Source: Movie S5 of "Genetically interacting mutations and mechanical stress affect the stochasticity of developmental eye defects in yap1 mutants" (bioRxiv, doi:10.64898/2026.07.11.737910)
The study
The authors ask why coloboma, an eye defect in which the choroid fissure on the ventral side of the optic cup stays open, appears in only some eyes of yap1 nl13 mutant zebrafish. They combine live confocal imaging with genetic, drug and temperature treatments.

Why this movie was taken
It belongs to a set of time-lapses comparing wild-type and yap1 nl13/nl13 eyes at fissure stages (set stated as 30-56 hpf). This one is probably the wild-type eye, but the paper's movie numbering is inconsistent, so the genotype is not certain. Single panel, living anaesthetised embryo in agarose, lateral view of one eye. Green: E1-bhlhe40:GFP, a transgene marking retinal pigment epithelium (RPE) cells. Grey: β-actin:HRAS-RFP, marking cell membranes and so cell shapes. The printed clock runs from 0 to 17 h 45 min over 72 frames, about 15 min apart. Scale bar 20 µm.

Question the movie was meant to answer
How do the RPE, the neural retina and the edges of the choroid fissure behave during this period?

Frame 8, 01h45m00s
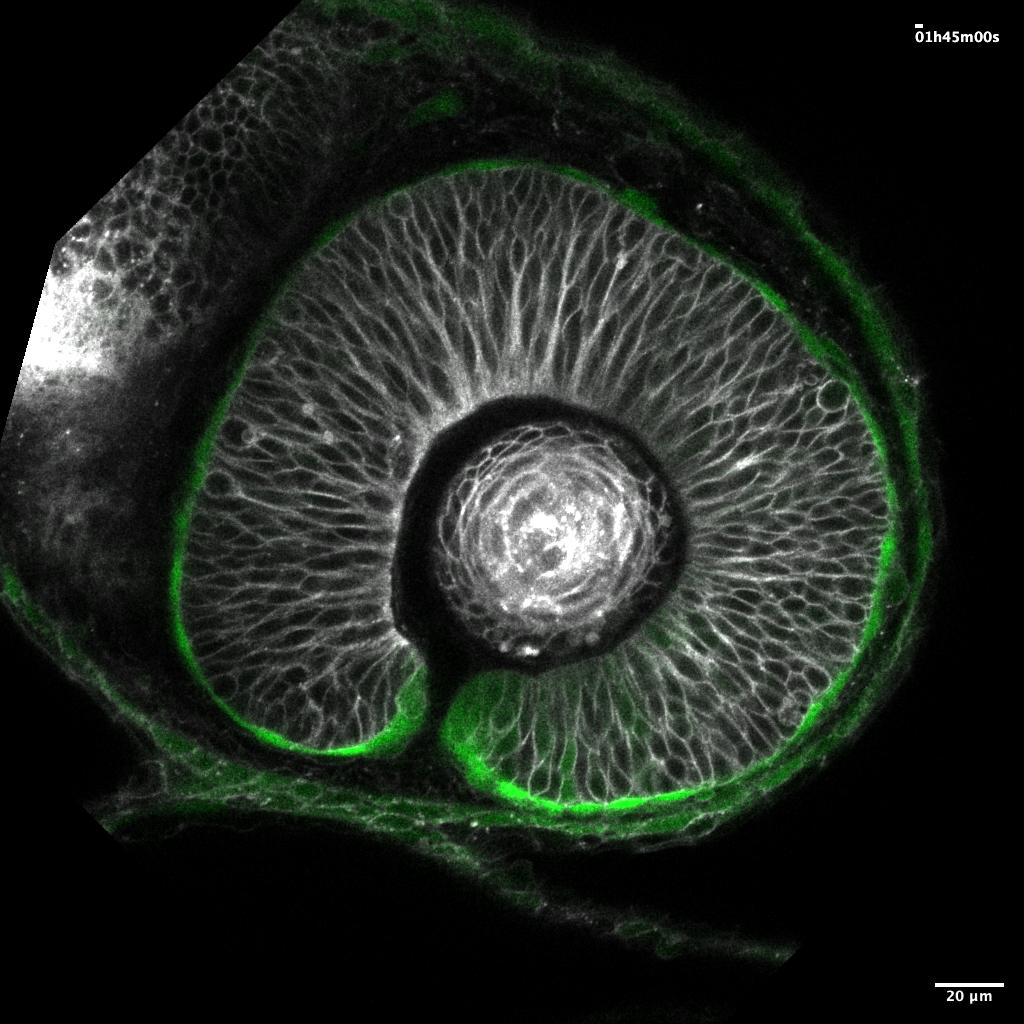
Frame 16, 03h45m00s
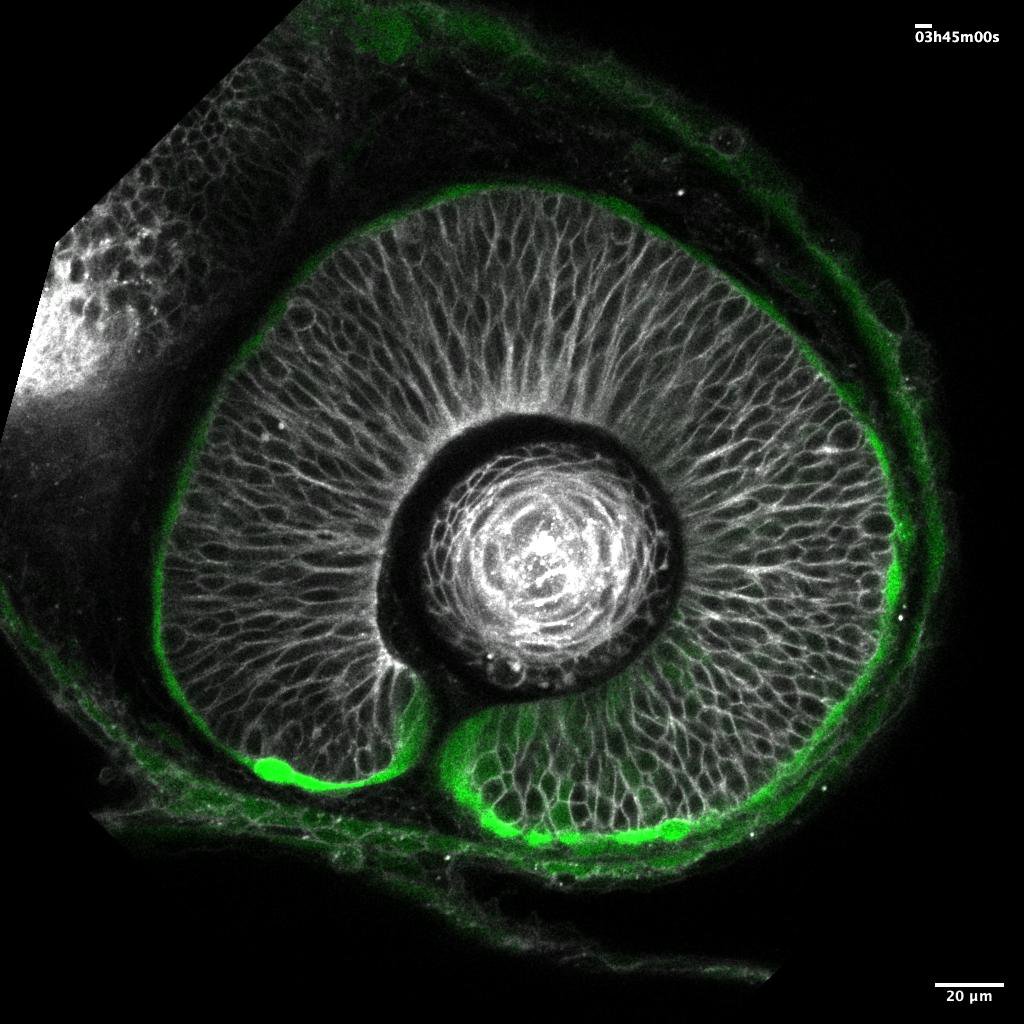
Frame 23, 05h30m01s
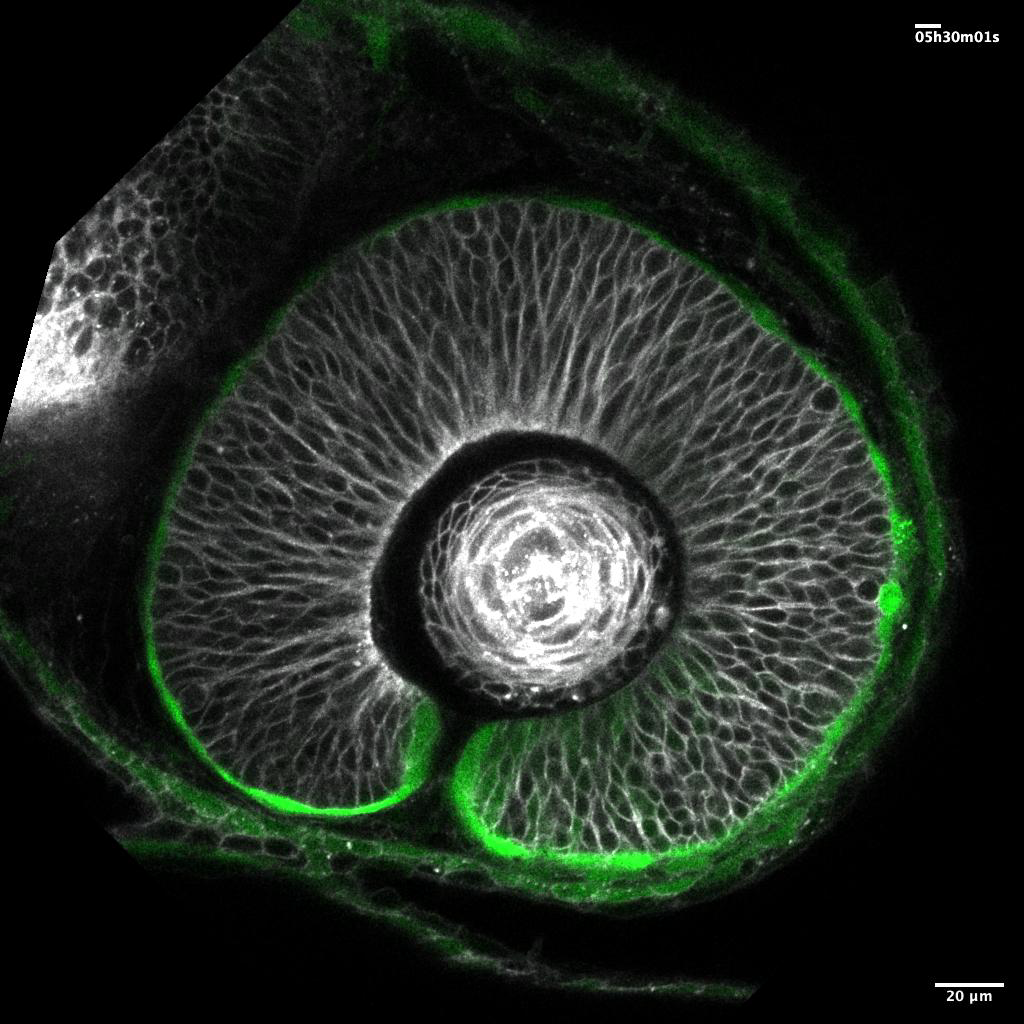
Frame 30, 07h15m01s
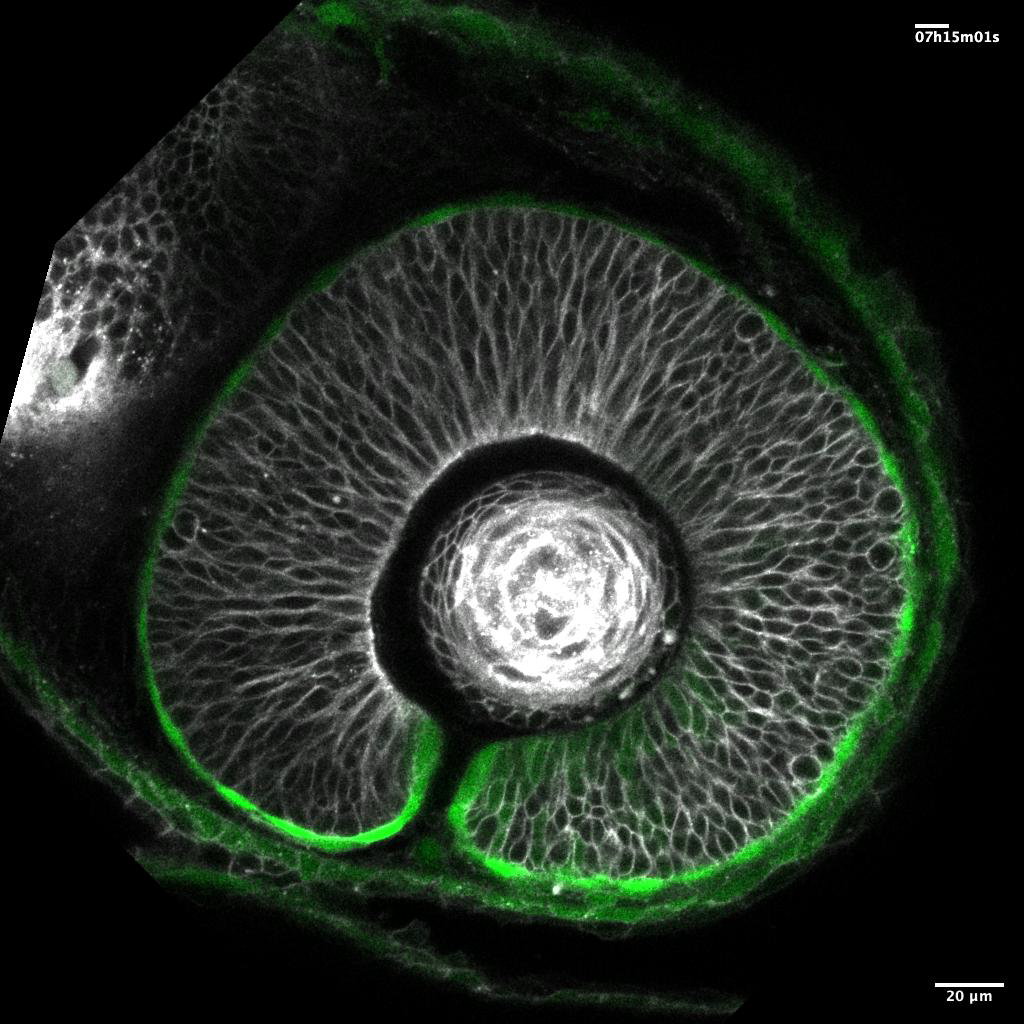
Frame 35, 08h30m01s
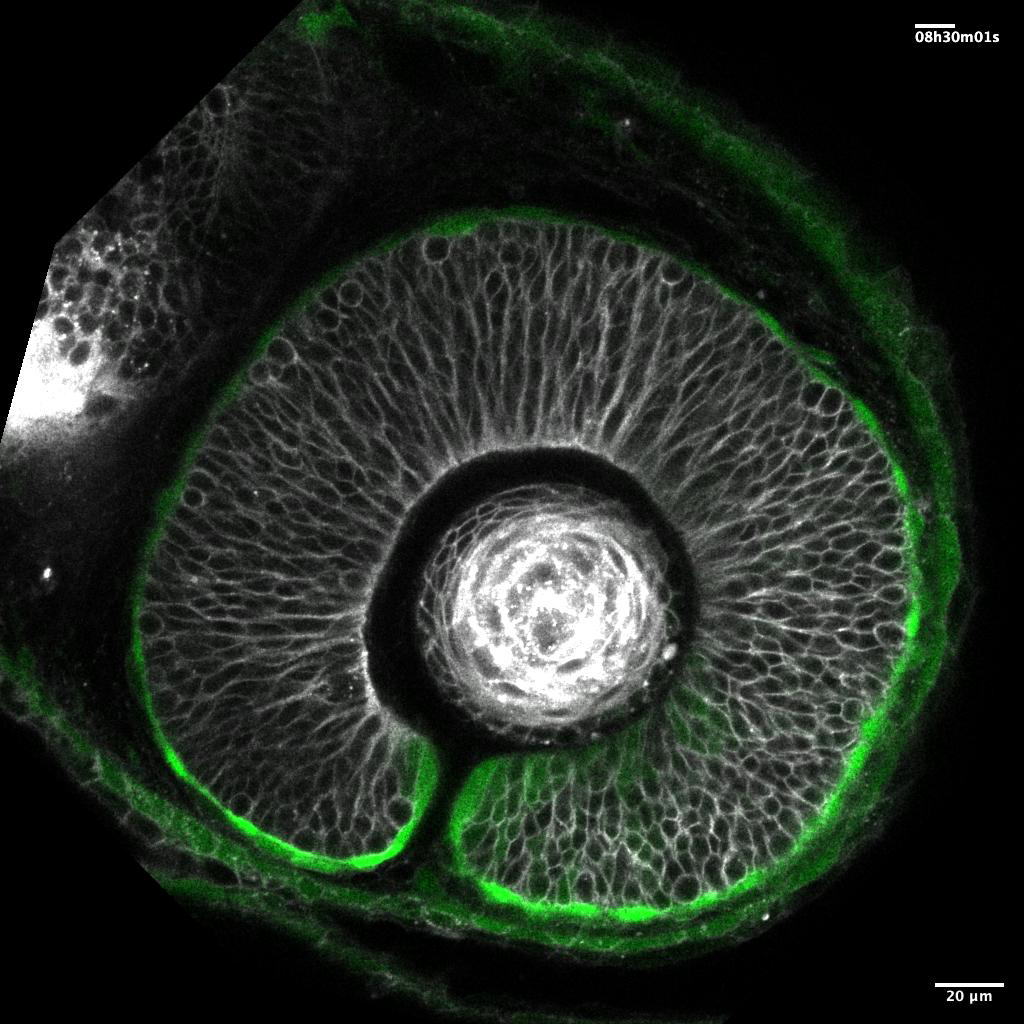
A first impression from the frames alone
Retinal cells of one lip lose and then regain their in-plane radial shape around the time the lips meet. Seen in frames: at 0-2 h the progenitors in this lip are long and radial. From about 3 h, and most clearly at 8-11 h, much of their thickness is a cobblestone of short polygonal profiles. After contact (about 11h15-12h00) they look long and radial again, clearly so by 13h30-14h00. Dorsal and nasal-side retina in the same sections stays radial throughout. Inference: the cells of this lip may tilt out of plane, or pack more nuclei across the layer, while the slit becomes parallel, then realign once the lips are joined. That would make closure a three-dimensional turning or unrolling of one lip, not only an in-plane approach. A tilt of the optical section that affects ventral retina most is the main alternative.

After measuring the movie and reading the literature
Fissure-lip cells seem to lose, regain radial shape
In one film of a closing zebrafish eye, cells in one lip of the ventral gap look short and then long again, but the recovery starts before the lips touch and, although this could not be tested without the image stacks, it is most likely due to the image plane cutting those cells at a changing angle.

The test that would decide this, reslicing the original z-stacks in several closing eyes, cannot be run on single-plane movies. What follows separates what is seen from what is inferred.

Seen. As the choroid fissure narrows, retinal progenitors in the lip farther from the brain change from long radial outlines to a cobblestone and back. Membrane alignment goes 0.63, 0.33, 0.66, lowest near frame 38; segmented profiles shrink from 526 to about 300 pixels and enlarge again, though the largest late values come from few, partly cropped profiles. The complete cycle appears in 1 of 3 eyes filmed at this stage; the loss appears in 3 of 3.

Two parts of the first description fail. The change includes neighbouring right-hand retina, and the left and opposite retina do not stay radial: they lose order after about frame 40. And recovery begins before contact: alignment is rising at frames 42-46 with a slit still visible, and the lips touch at frames 47-49.

Inferred. Dividing progenitors become smaller and more crowded throughout the zebrafish retina at these ages (PMC6117063; PMC12063663), which may explain part of the loss but not the regain. A changing angle of cut is my preferred cause of the regain, at about 0.55. In its favour, the lens-retina gap widens with alignment (Spearman 0.90), the opposite retina falls as the lip rises (-0.91), and the lens section shrinks while other lenses grow.

The evidence against it is substantial. Alignment starts to rise before the gap widens or the lens section shrinks. Short-term changes of the two sides are uncorrelated, and early on they move together. The gap does not predict alignment in the other two movies. Patch persistence in the lip rises late. Ganglion-cell differentiation may account for some loss on the opposite side. A real three-dimensional turning of this part of the retina, not caused by contact, therefore stays open.

The 2 mutant eyes lose order on the same side and never fully regain it. Mutant biology or continued bulging out of the plane would both give this; with one closing eye they cannot be separated.

Fig. 3A shows this eye as wild type, with the change visible but not described in the passages read. The nearest report is polarity turning in cells lining the fissure (PMC5826230), not a whole-lip cycle.

Verdict: a real change in the image, most likely sectioning geometry over known crowding, with the mechanism untested.

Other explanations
(a) Real 3D turning of temporal-side retina in a fixed plane, unrelated to contact. For: same-side loss in 3 of 3 eyes; axis-free coherence falls too; the regain begins before the gap or lens section signals a plane change. Against: no z data; regain in 1 of 3 eyes; neighbouring retina is included. About 0.25.
(b) Growth-related crowding alone. For: smaller, more numerous profiles are known for the whole retina at 20-48 hpf (volumes 440 to 140 um3, PMC6117063; nuclei shorten to 42 hpf, PMC12063663) and profiles shrink dorsally too. Against: it does not predict the regain, and PMC6117063 reports cells becoming thinner and more elongated. A likely contributor to the loss; sole cause about 0.1.
(c) Realignment triggered by contact or fusion. Against: it begins before visible contact and spans 60 degrees of retina. For: much of the rise is after contact, and a hidden contact at another depth cannot be excluded. About 0.06.
(d) Focus loss, bleaching or saturation. Brightness falls late (45.8 to 34.3; no repeated frames), but the lip regains alignment as signal falls. Below 0.05.
(e) Ganglion-cell differentiation may cause part of the late fall on the opposite and left side (bright plexus left of the fissure), which weakens the tilt argument.

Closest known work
Nearest: PMC5826230 (opened, passages), same laboratory and imaging; cells LINING the fissure reorient apico-basal polarity during fusion. Left as new, if real: a loss-then-regain across the whole thickness of one lip and adjoining retina, seen in 1 eye.
PMC7215994 (opened, passages): pioneer cells turn about 90 degrees after contact and join the neural retina. Differs: few cells, after contact.
PMC6395882 (opened, passages): temporal margin is formed by a ventral perpendicular tissue flow, nasal margin partly by stalk tissue. Differs: earlier stage.
PMC6117063 (opened, passages) and PMC12063663 (opened, passages): tissue-wide thinning, volume loss and packing at 20-48 hpf; not lip-specific, no regain in the passages read.
PMC12183768 (opened, passages): mouse Shroom3 and margin alignment; not this sequence.
PMC6606025 (listing only): chick fissure closure.

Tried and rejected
Contact as trigger: disfavoured by order of events. In-plane bending: rejected, axis-free coherence falls equally. Lens-retina gap as a general predictor: pooled Spearman 0.45 here, 0.14 in S6, 0.05 in S7, so not general. The gap measure on the dim left side late in the movie is unreliable: it reads near 0 where a gap is visible. Automatic slit width failed. See-saw tilt as cause of the early loss: came out against (+0.73 in frames 1-36). The sector 105-150 deg includes the fissure and the other lip's edge and was left out. Movie S1 not opened.

